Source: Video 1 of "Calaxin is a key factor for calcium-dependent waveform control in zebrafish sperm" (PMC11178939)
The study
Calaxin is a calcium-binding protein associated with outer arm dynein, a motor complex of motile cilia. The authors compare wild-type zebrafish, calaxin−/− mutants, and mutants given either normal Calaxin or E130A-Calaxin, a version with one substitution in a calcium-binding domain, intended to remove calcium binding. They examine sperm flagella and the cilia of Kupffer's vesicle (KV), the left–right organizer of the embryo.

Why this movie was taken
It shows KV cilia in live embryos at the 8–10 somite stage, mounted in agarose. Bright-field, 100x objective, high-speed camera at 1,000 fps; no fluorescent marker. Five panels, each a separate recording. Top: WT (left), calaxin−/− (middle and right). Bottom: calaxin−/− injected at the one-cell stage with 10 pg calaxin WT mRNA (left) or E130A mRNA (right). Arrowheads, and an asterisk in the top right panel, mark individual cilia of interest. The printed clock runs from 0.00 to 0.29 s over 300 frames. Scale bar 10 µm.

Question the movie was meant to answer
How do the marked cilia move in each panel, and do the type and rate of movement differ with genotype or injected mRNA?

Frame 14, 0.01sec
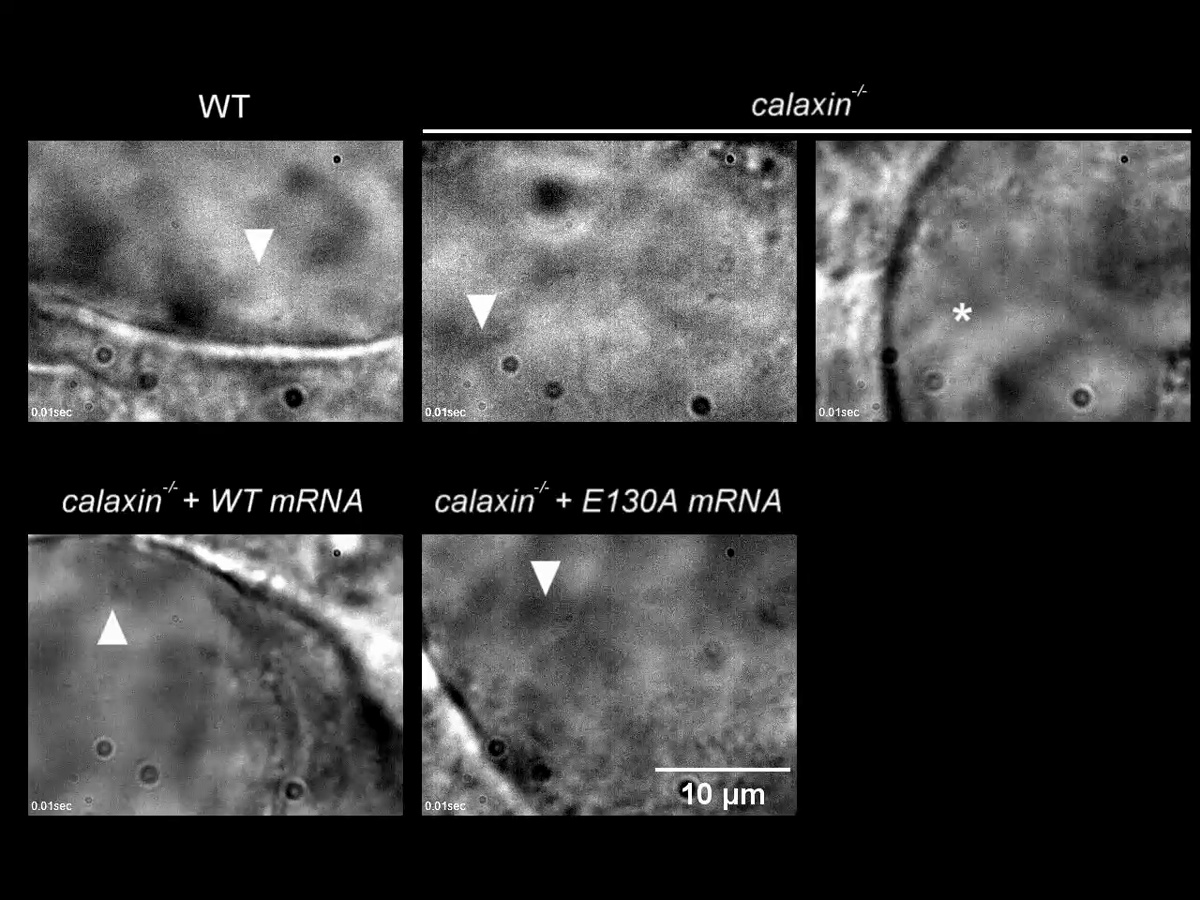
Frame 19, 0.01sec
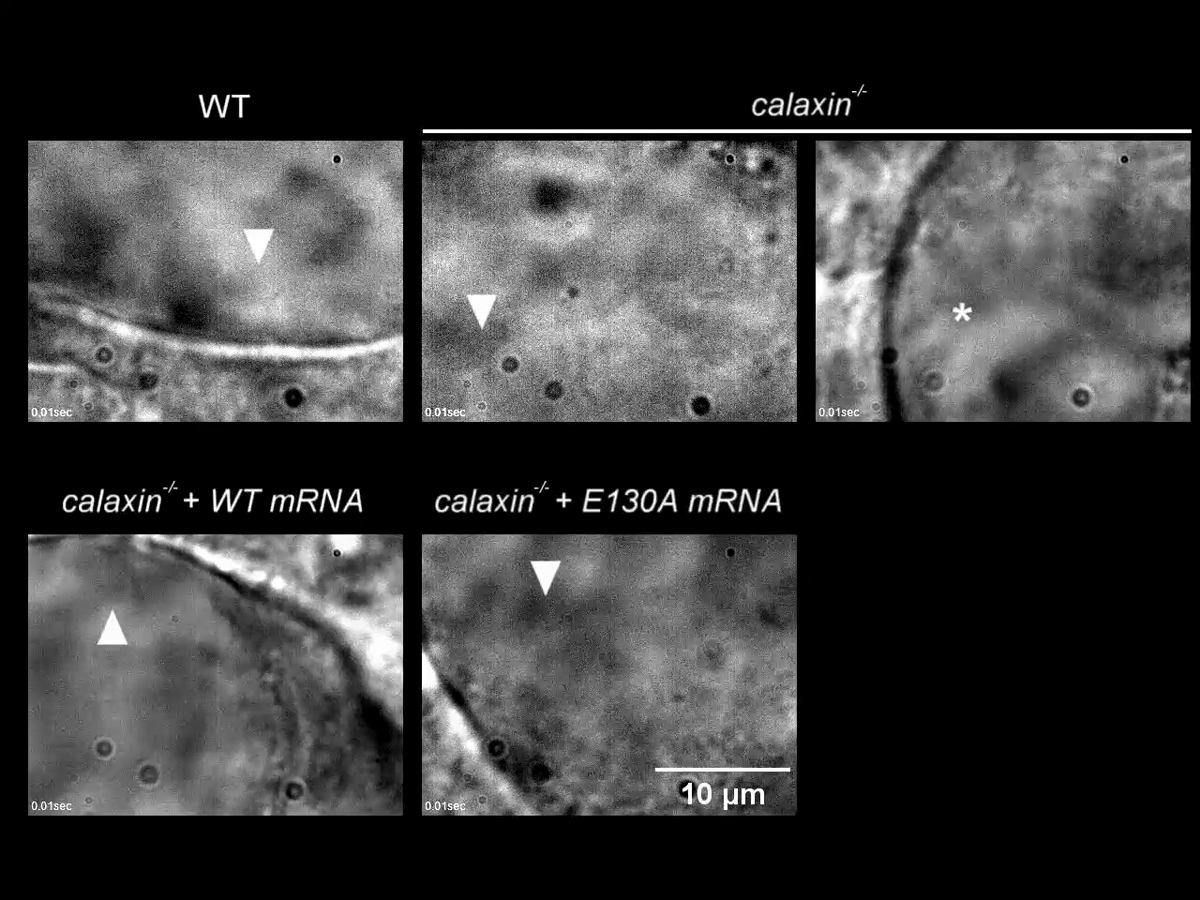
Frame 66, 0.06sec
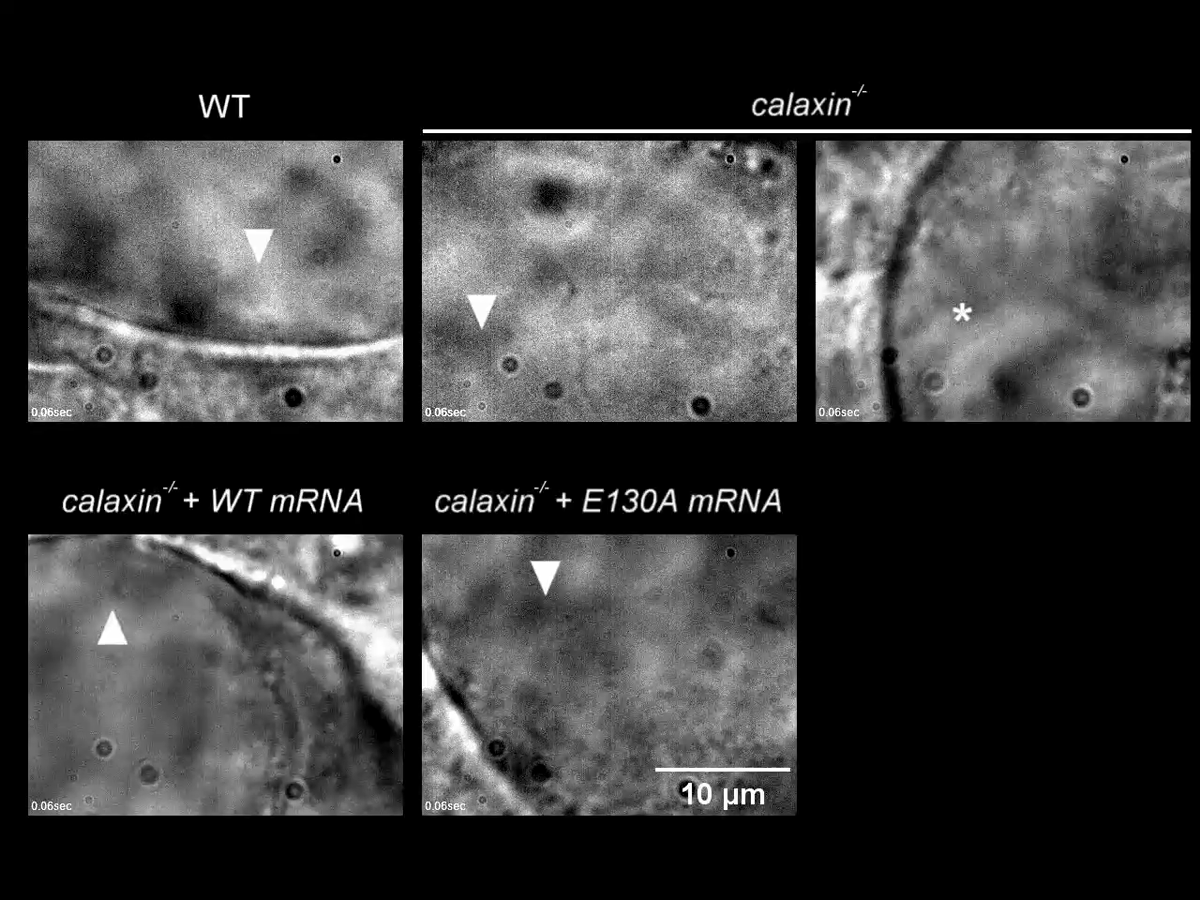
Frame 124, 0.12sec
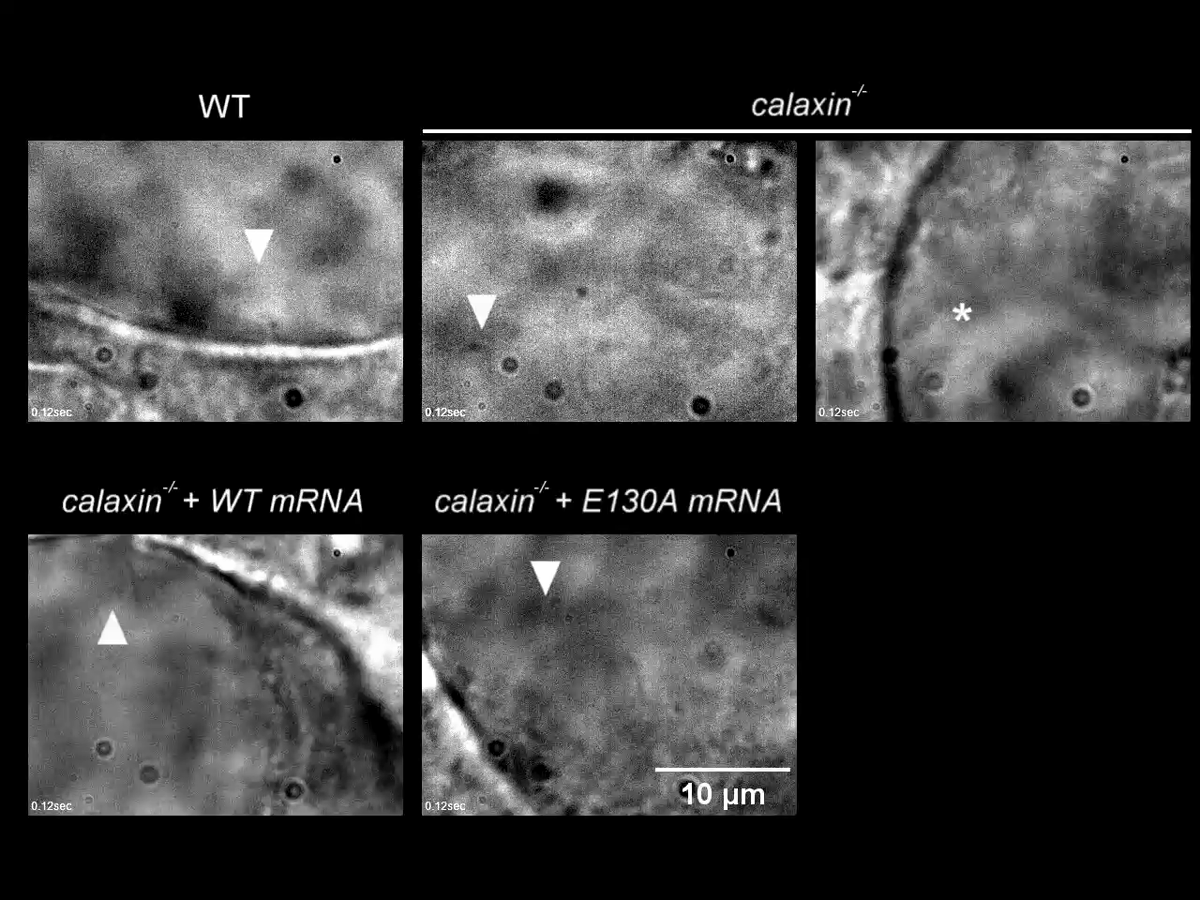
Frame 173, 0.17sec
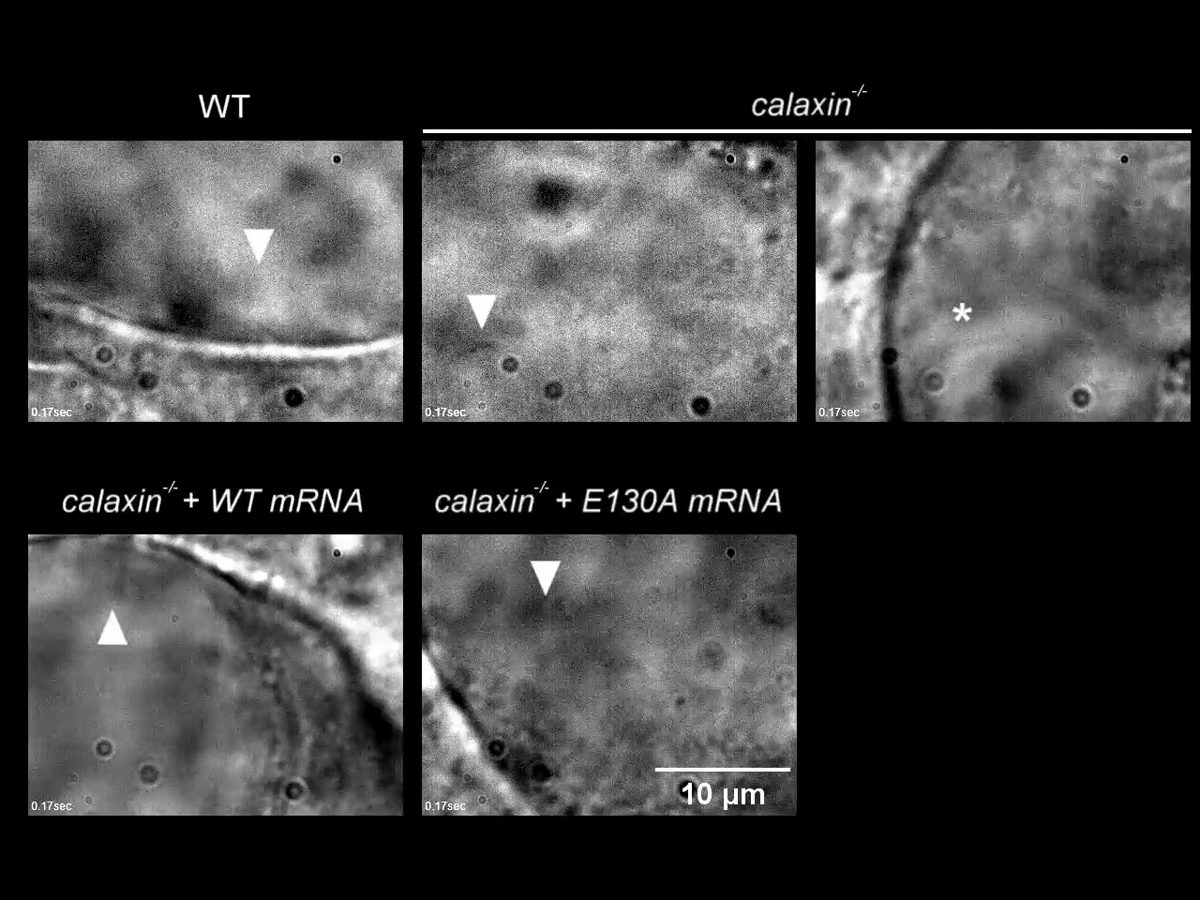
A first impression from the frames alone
Each wide, aberrant turn follows an unusually brief, sharp turn. The kymograph (seen) shows two aberrant turns of this mutant cilium: an open arch at about frames 35-55 and a pale closed ring at about 163-180. The turn just before each one is also unlike the rest. It is a thin, dark, steep streak lasting about 5-7 frames (about 15-20 and 144-151), with little of the pale tail that makes most other turns last about 10-13 frames. The notes recorded the wide turns but not this prior change. Inference: the orbit may go wrong over at least two turns, with the shaft first moving fast or leaving its usual plane and then overshooting into a flatter, wider sweep. That would suggest a bend-switching error carried into the next cycle rather than independent noise. There are only two events, the two wide turns differ in shape, and a fixed line can make an oblique crossing look brief.

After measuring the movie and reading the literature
A mutant cilium flattens its circle, then backtracks
In one living zebrafish embryo without Calaxin, one whirling cilium twice narrowed its loop for a turn, then swung to and fro for about one turn instead of circling, and then resumed circling the same way.

A cilium in Kupffer's vesicle should whirl one way so that it pushes fluid one way. The first reader saw, on a single-line kymograph of an unmarked mutant cilium, two odd wide turns, each after an unusually brief turn. This report concerns that one cilium and those two events. More cilia, longer records and 3D views are needed for any claim of prediction and do not exist here.

The turn before each event is truly different. The cilium normally circles clockwise on screen at 41 Hz. Eight ordinary turns enclose 496-700 square pixels; the two preceding turns enclose 168 and 103, and the events -35 and -71. The same four segments stay lowest under three other settings, although one makes the event areas positive.

The description needs correcting. The preceding turn is narrowed, not reliably brief: its crossing is short on lines at x=150 and 154 but long at x=146. Its speed is outside the ordinary range in only one of the two cases. The 'wide turns' are not wide orbits. The cilium swings to the lower left, stops, sweeps back over almost the same path, stops again and resumes clockwise circling. Its angle runs backwards at frames 29-45 and 160-170.

I read each event as one failure with two phases: the rotating part of the beat fades, about one cycle is nearly to-and-fro, and the old sense returns. This supports the idea that the fault spans more than one turn, but not a fast stroke overshooting into a flatter, wider sweep. The pairing is 2 of 2, a 1-in-45 match worked out after the fact.

Frames are not repeated, tissue is stable, and the drifting particle is nearest when the beat is ordinary. None of six comparison cilia with measurable orbits lost its sense of rotation. Some did show brief low-area windows without reversal, mostly dependent on threshold, so a dip alone is not a specific warning. Two more cilia, one of them rescued, gave negative areas but are too edge-on or faint to judge. The paper's other movies show only sperm.

The paper sorts cilia as regular or irregular by kymograph and in review suggests reduced dynein and incomplete bend propagation. The nearest work I opened reports mouse nodal cilia without Calaxin often moving in a plane. What remains new is the switch inside one fish cilium, lasting about a cycle, after a narrowed turn. Its cause is untested.

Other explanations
1) Kymograph artefact only: explains the brevity (reversed at x=142-146) but not the tracked orbit change. As the sole explanation 0.05.
2) Single two-phase event versus an error carried from one cycle to the next: I favour the single event, 0.6; two events cannot decide.
3) Tilt or focus change of a still-rotating cilium: the stop-retrace-stop sequence speaks against it, but the view is 2D. 0.1.
4) Collision with the drifting dark particle: it moves steadily from x=75 to 106 px and is closest late, when the orbit is ordinary. 0.03.
5) Neighbour flow or vibration: tissue is stable and the arrowheaded cilium keeps its sense; the irregular right-hand neighbour could not be phased, so this is not excluded. 0.1.
6) Chance pairing of narrow and back-swept turns: 1/45, post hoc. 0.25.

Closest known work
Nearest, opened by passages: PMC6586612. Calaxin-null mouse nodal cilia move 'in an irregular, not rotary manner and often in planar trajectories'; mutant zebrafish KV cilia beat with an irregular cycle. Same: gene, organ, loss of rotary motion. Left as new: one KV cilium that mostly rotates, loses rotation for about a cycle after a narrowed turn, and recovers its sense. Its figures and movies were not available to me and may contain such an event.
PMC10139691 (opened) and PMC6008050 (opened): rotating/irregular/immotile classes from kymographs.
PMC7616081 (opened): memory in beat intervals of Chlamydomonas, no loss of rotation.
PMC8048621 (opened): review of helical-planar switching under viscosity.
PMC6023239 (abstract only): alternating rolling sense in mouse sperm.
Searches cover titles and abstracts only; a last one was refused.

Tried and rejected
Repeated frames: none. Drift: under 2 px. Principal-component phase also backtracks for this cilium (0.93 turn by frame 45), but empty background gives 1.4-3.3 net turns and 1.4-2.3 turns of backtrack, and this cilium's two components explain little more than background, so the method is not evidence here and says nothing about the asterisk panel, mid_top or mid_right. Rolling area at three thresholds: this cilium falls to -0.71 to -0.84 of its median with two sustained low runs of 24-30 windows; minima elsewhere are arrowheaded mutant 0.16-0.21, E130A arrowhead 0.03-0.37, WT 0.13-0.47, WT-mRNA cilia 0.28-0.46, E130A bright 0.76-0.81. E_left and mid_right did go negative (-4.6 and -5.7 of a tiny median); I treat them as untestable because their projected area is small, not as negatives, and E_left is a rescued cilium. Period: events about 132 frames apart, only two.

